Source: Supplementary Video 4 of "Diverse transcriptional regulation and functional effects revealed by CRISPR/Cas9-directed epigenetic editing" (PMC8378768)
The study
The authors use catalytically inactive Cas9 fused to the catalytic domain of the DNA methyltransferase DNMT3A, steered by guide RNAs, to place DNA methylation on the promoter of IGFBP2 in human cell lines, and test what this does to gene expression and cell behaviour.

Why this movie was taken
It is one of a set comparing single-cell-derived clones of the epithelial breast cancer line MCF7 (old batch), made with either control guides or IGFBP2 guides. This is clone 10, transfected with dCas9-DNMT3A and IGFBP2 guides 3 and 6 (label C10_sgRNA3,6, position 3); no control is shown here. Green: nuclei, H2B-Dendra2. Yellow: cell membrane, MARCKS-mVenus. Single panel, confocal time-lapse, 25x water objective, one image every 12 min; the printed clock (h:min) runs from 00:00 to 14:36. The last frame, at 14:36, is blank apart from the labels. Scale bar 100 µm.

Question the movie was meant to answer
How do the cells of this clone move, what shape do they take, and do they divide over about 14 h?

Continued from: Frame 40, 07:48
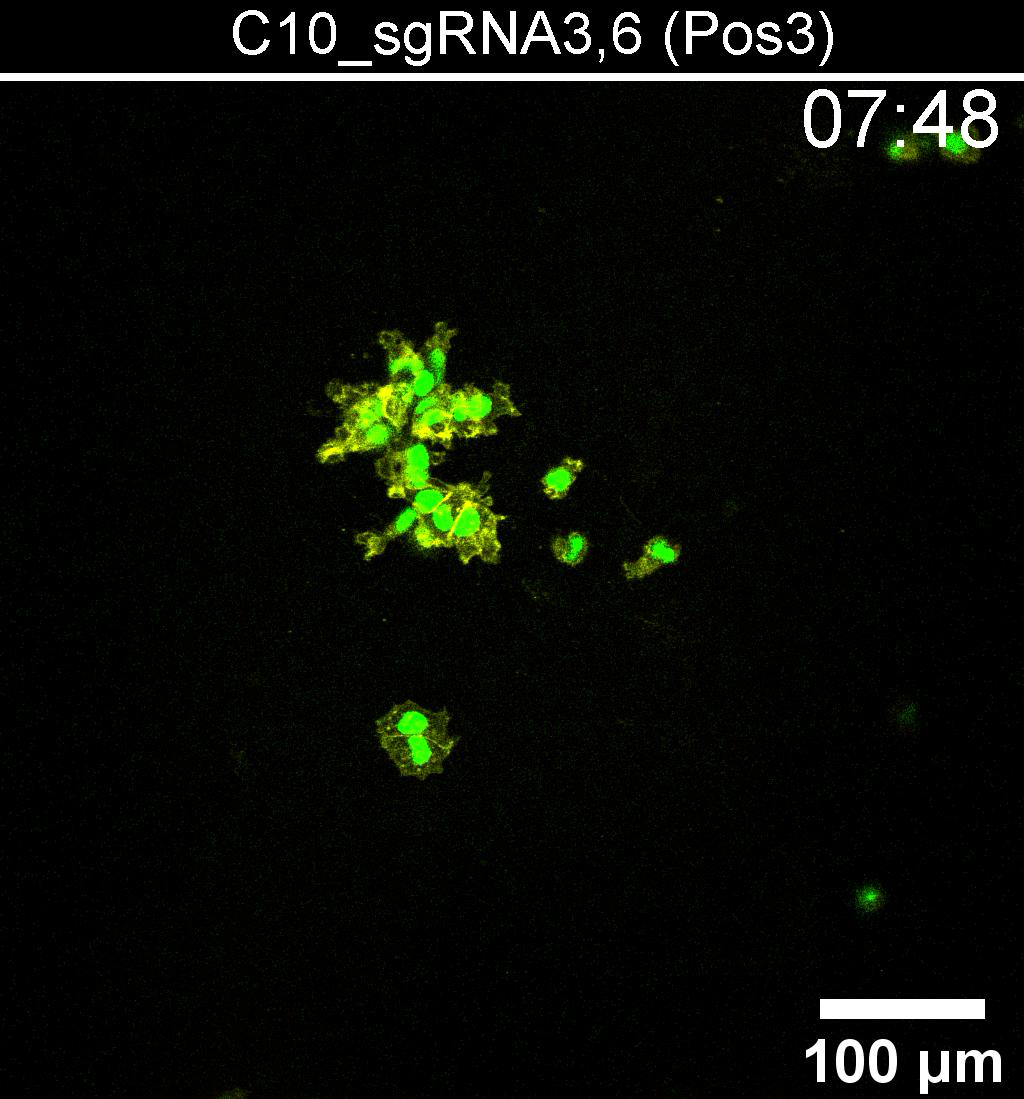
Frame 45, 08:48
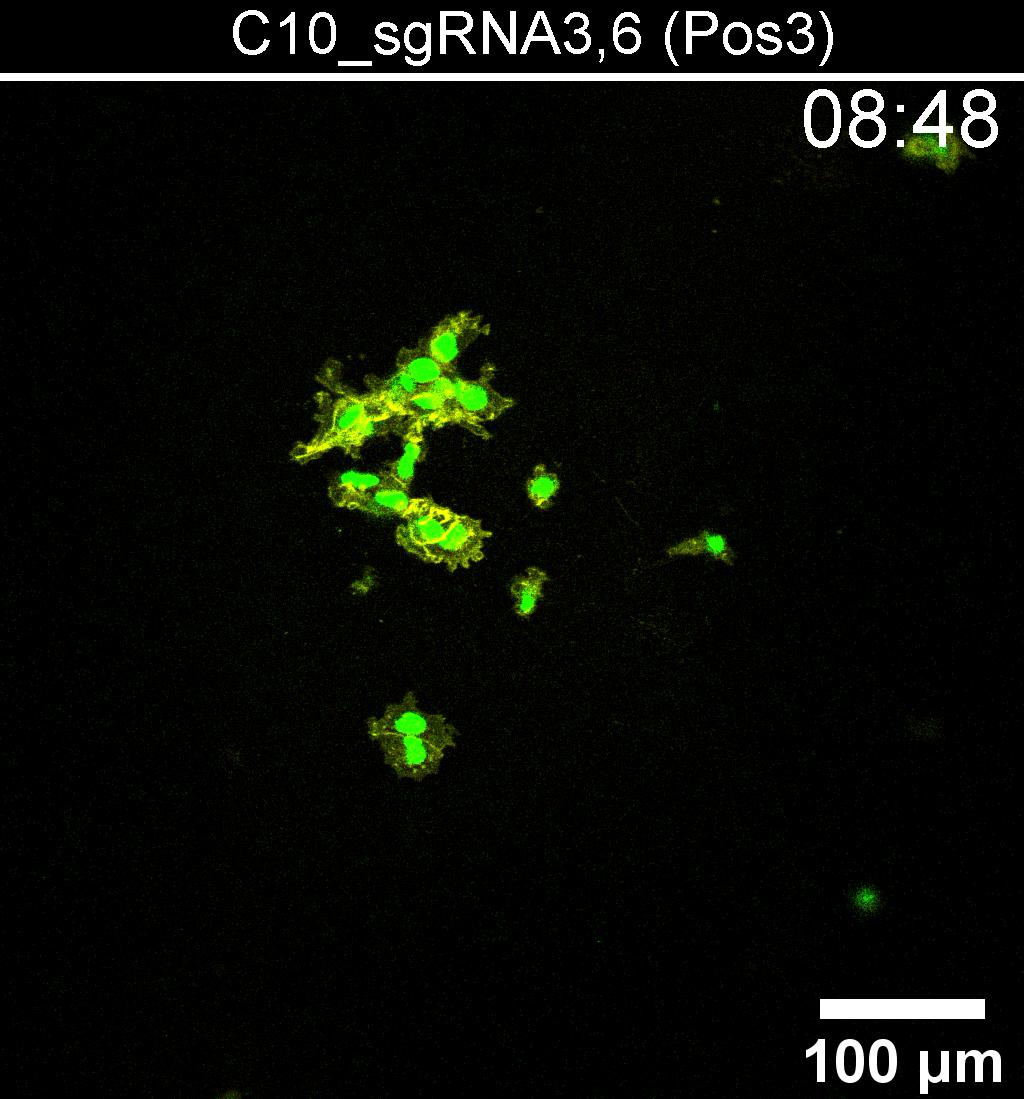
The colony's reconnection fails and is then partly rebuilt. The neck I described as shortening and broadening was not stable: its nuclei slide toward the lower cluster from 08:12, and by 08:24 a gap separates the clusters. A thin process bridges it at 08:36, and by 08:48 a cell with an elongated nucleus reaches across again, which suggests that cell contacts are repeatedly overloaded and remade. The upper cluster meanwhile spreads out, pulling a tapered edge outward.

The lower cluster's side process withdraws, and a small MARCKS-positive body without a clear nucleus lies beyond it at 08:12. This is probably another cytoplasmic fragment. It spreads briefly, then shrinks.

The leader regains polarity, its nucleus moving about 30 µm outward with a tail trailing behind. Of the other two single cells, one stretches at both ends until 08:36, then rounds with little net gain; the other travels about 40 µm, retracting a rear process. These cells appear to differ in how well they sustain one front.

The daughters barely move, and no cell shows a clear division figure.

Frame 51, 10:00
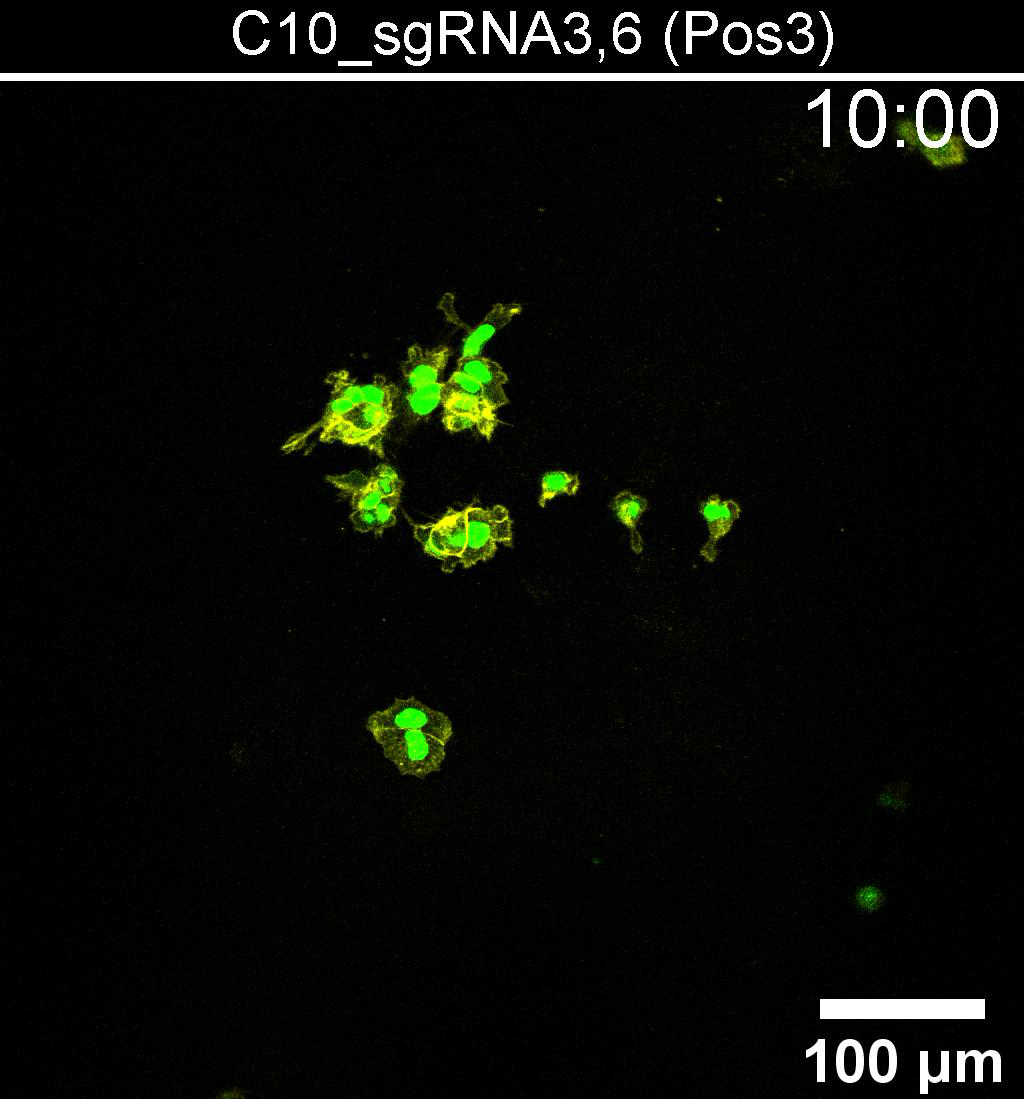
The colony loses its cohesion again, this time along several seams. The bridging cell resolves the tug-of-war by joining the upper cluster: its nucleus moves up out of the gap by 09:24, and its link to the lower cells is gone by 09:48. The lower cluster separates into two groups with only a fine strand between them, and by 10:00 the upper cluster's left group has detached too. A border cell stretches outward from the rest, its nucleus elongated behind a forked front, so its traction may have helped open that seam. Membrane stays bright between cells within each group, suggesting that small sets keep strong adhesion while connections between sets fail.

In the lower-right group, a thick, curved MARCKS line wraps round one cell's nucleus. From 09:12 the enclosed H2B looks mottled, and by 09:24–09:36 another nucleus lies flattened at its edge. Simple stacking, or early engulfment of one cell by another, could produce this.

One single cell travels about 80 µm in 72 min, mostly along the colony's flank, and ends with a trailing tail. The leader turns instead, moving only about 20 µm, so its regained polarity did not give lasting direction. The daughters stay paired.

One lower group's H2B breaks into several small bodies, probably overlapping or lobed nuclei, though fragmentation is possible. I see no clear division figure.

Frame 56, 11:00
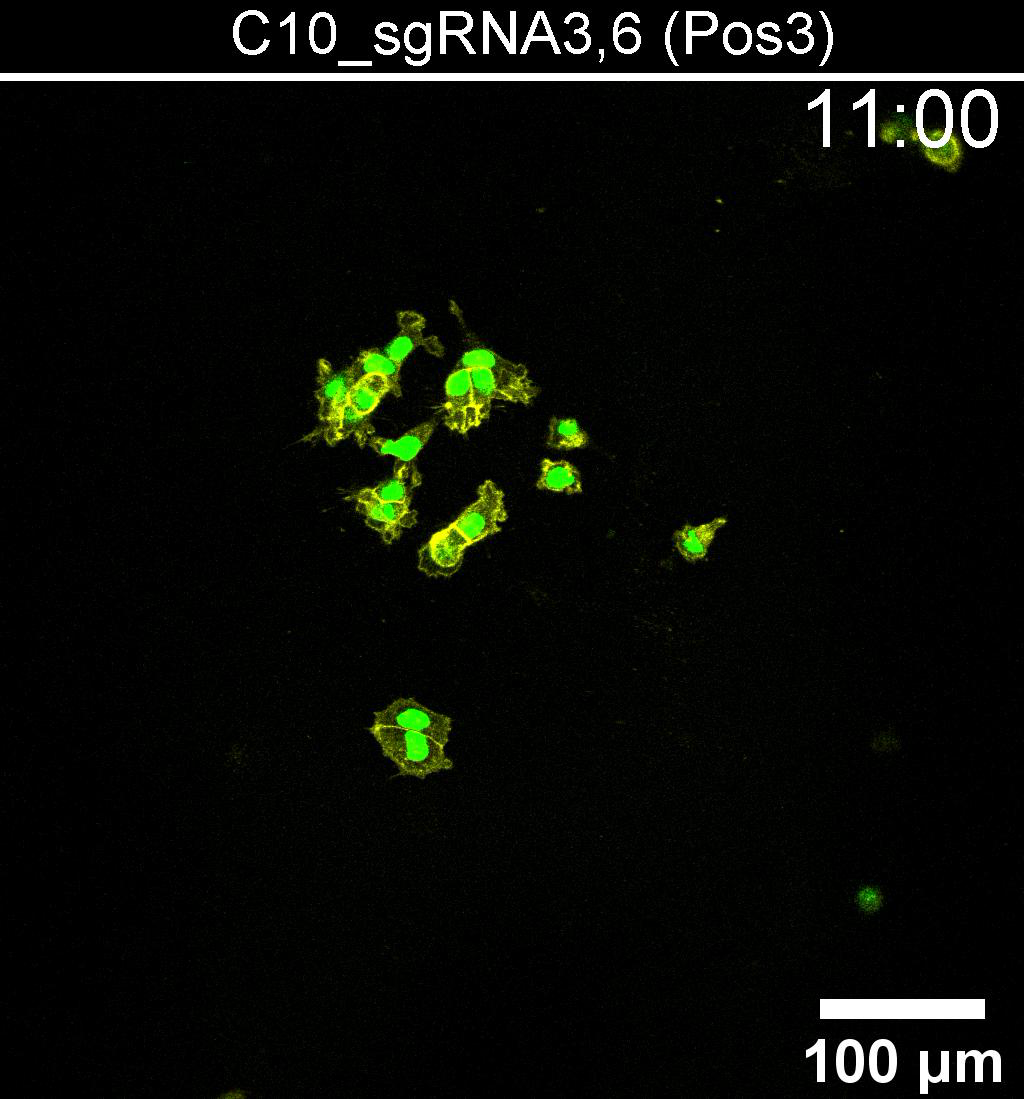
The former colony is now trading cells between small groups. The middle group at the upper seam dissolves: by 10:24 its nuclei bridge toward the left group, which appears to gain some of them by 10:36. Another cell drops out of the seam and reaches the lower-left group by 11:00, its rear still stretched toward the upper-right group. New adhesions and front traction probably outpull the old contacts.

Two single cells meet around 10:36 and part by 10:48, so touching did not produce lasting adhesion. One had moved about 60 µm inward over the hour. The outermost cell stretches at both ends, collapses, then extends one process, with little net travel. Its H2B is smooth when stretched and patchy when rounded, favouring shape or focus over damage; the lower-left group's nuclei likewise look less fragmented.

In the lower-right group, the MARCKS ring still surrounds dim, mottled H2B, and from 10:12 to 10:48 a second, bright nucleus is pressed against its outer side. Cell-in-cell engulfment, seen in 1.5–2% of adherent MCF7 cells (PMC5624876), would look like this, but so could stacking: the left group also shows a MARCKS ring with nuclei crowded round it. The daughters stay paired, and I see no clear division.

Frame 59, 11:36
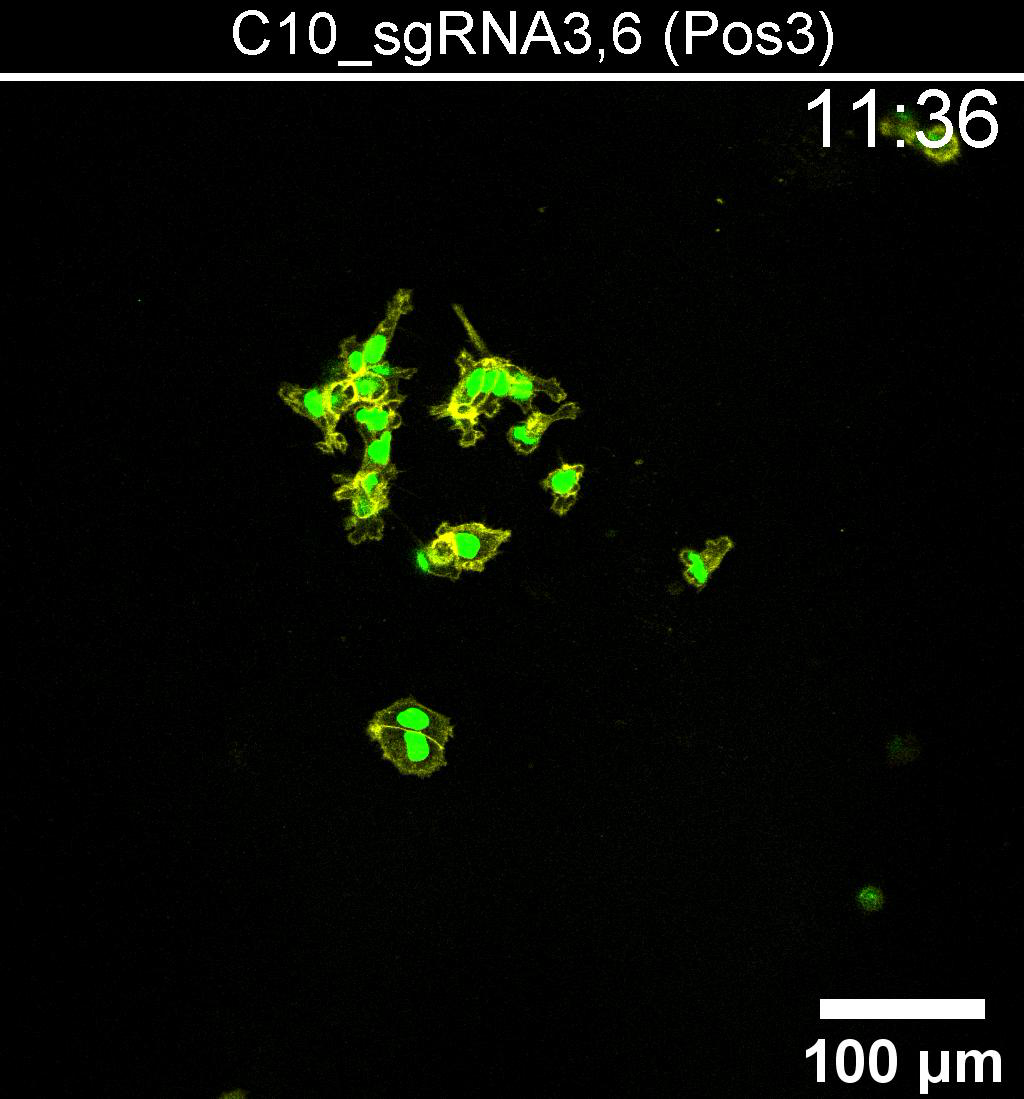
The left side of the former colony is knitting back together. The cell that dropped out of the seam frees its rear from the upper-right group by 11:12. Nuclei from the two left groups then line up, and by 11:36 they form a nearly continuous file, so new contacts probably now bear the traction. At the top, one cell pushes outward until 11:24 with its nucleus elongated behind the tip. The nucleus is back against its neighbours by 11:36 although the protrusion remains, so protruding did not free the cell.

In the lower-right group, the mottled H2B inside the MARCKS ring dims, while the nucleus on its outer side, out of view at 11:00, returns faintly at 11:12 and as a compact crescent by 11:36. A host nucleus pushed aside by an engulfed cell looks like this in other MCF7 cultures (PMC5624876). The left group's ring instead resolves by 11:12–11:24 into adjoining cells with smooth nuclei, so a ring alone does not show engulfment.

One single cell moves about 25 µm to the edge of the upper-right group; the other two gain little. The daughters stay paired, and no division figure is clear.

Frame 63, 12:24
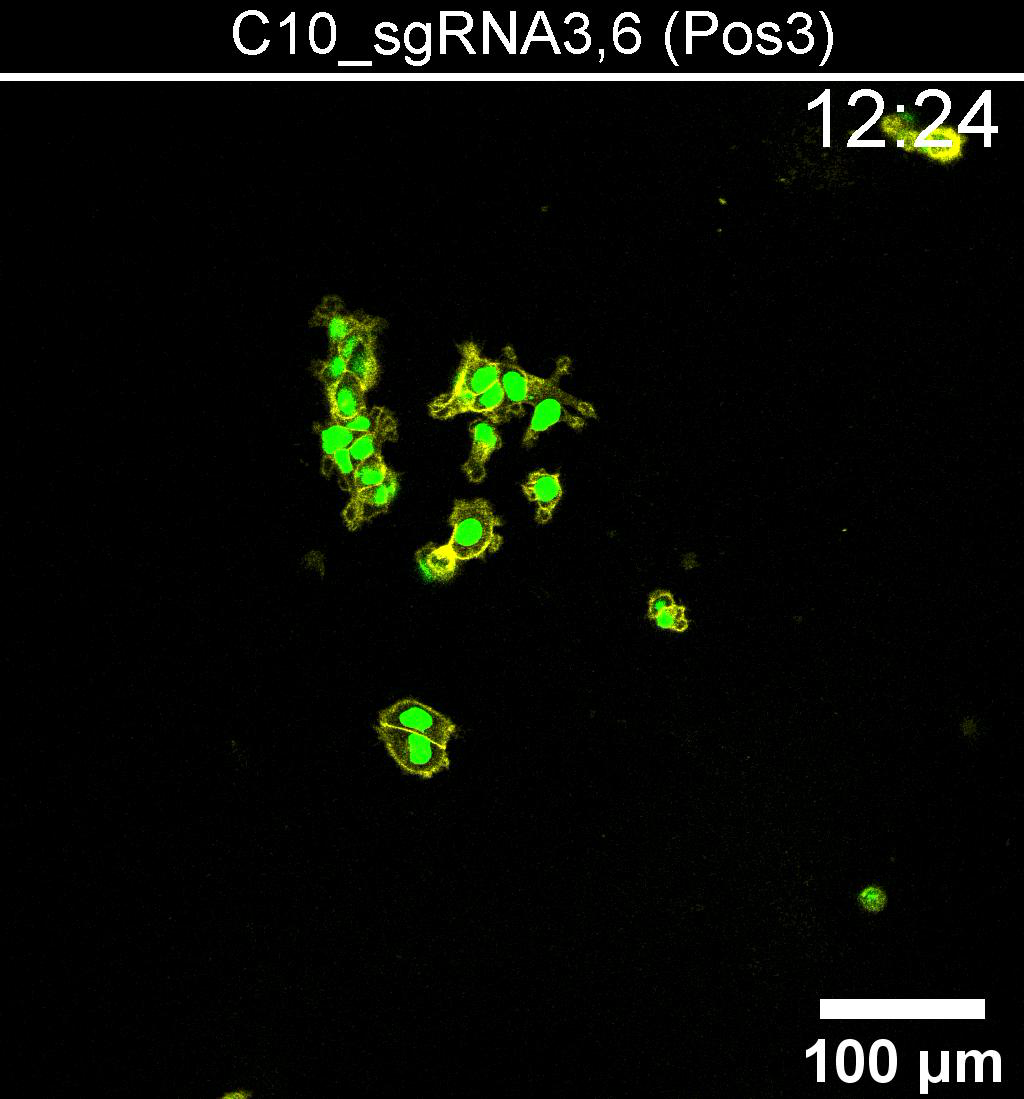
The left-hand cells consolidate while the upper-right group comes under renewed strain. The left file withdraws its side and top protrusions and narrows to about 50 µm across by 12:24, its nuclei packed along one column, probably because junctional actomyosin now pulls cells inward. It sheds a small, H2B-free MARCKS-positive fragment at 11:48, which has faded by 12:24.

The upper-right group's long process is gone by 12:12, while a border cell's nucleus moves outward, still joined by a membrane sheet. The single cell beside it repolarizes: it withdraws one process, shifts about 20 µm beneath the group, then extends another away from it.

In the lower-right pair, the MARCKS ring and its H2B crescent stay together as the partner pulls away to a narrow contact, so ring and crescent nucleus probably belong to one host cell. The ring's interior holds granular MARCKS, nearly twice as bright as the daughters' cytoplasm, and only faint H2B. That argues against a clear vacuole and leaves engulfment or stacking.

The outermost cell moves about 35 µm and rounds; its H2B becomes two-lobed, without a visible mitotic plate. The daughters remain paired.

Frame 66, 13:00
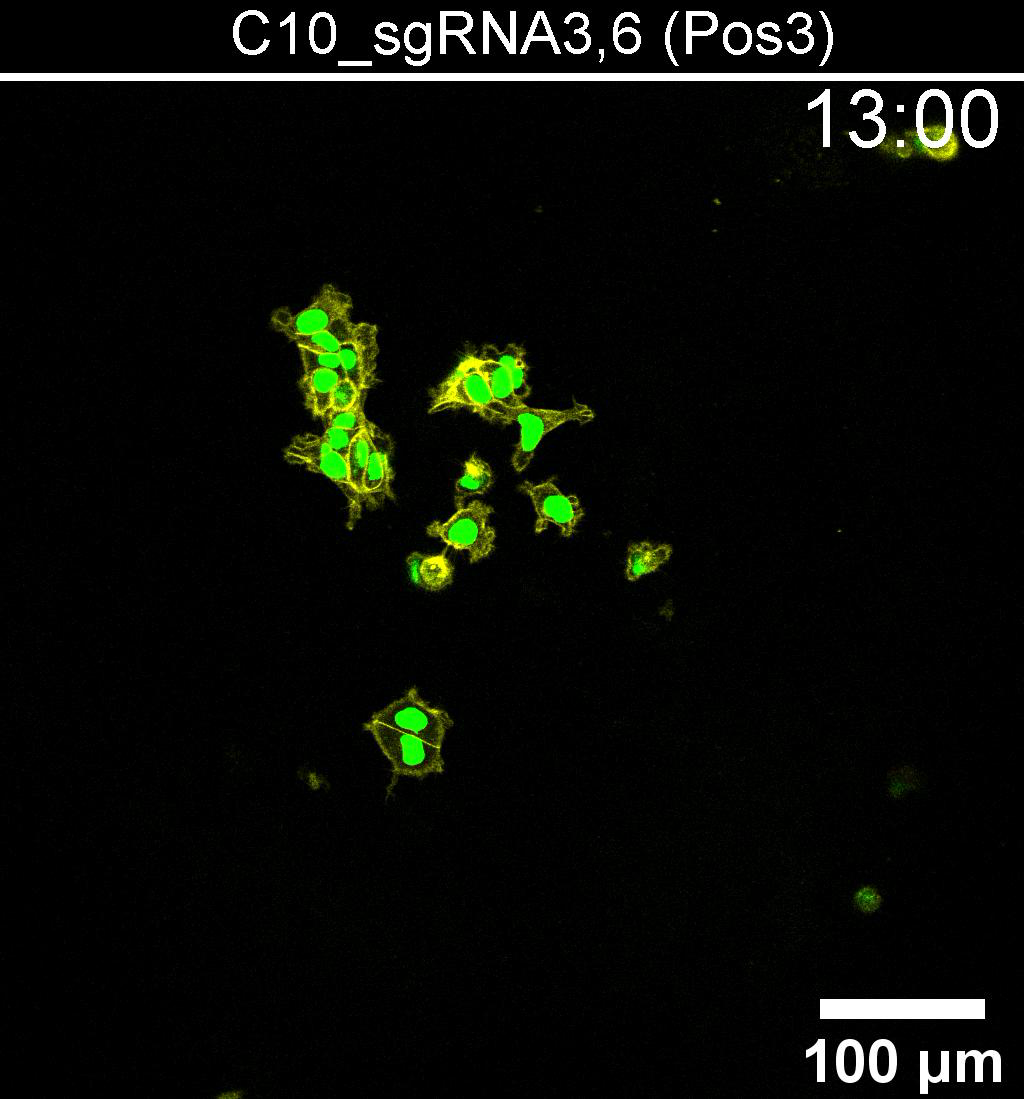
The upper-right group loses a cell and then regains it, so contacts here are still being broken and remade. The membrane sheet to its border cell has gone by 12:36. The cell, now pulled out at several corners with an angular nucleus, stays nearby until a process bridges the gap again by 13:00. The single cell beneath presses up to the group at 12:36, then moves about 35 µm away in 24 min and rounds beside the lower-right pair, so touching again brought no lasting adhesion.

The left file respreads: its nuclei flatten into view and protrusions push out on both sides, so its narrowing was temporary contraction. A dim H2B-free body, probably the fragment it shed, lies far from the file at 12:36 and moves about 50 µm farther by 12:48, so it is probably drifting loose rather than crawling.

In the lower pair, a dim H2B crescent stays pressed against the MARCKS ring. The mottled signal inside at 13:00 is MARCKS rather than H2B, so the ring holds membrane-rich contents without a distinct nucleus in this plane; a dying engulfed cell would fit. The outermost cell's two-lobed H2B becomes one mass by 12:36, arguing against division, and the cell moves about 30 µm inward. The daughters stay paired, and no mitotic figure appears.

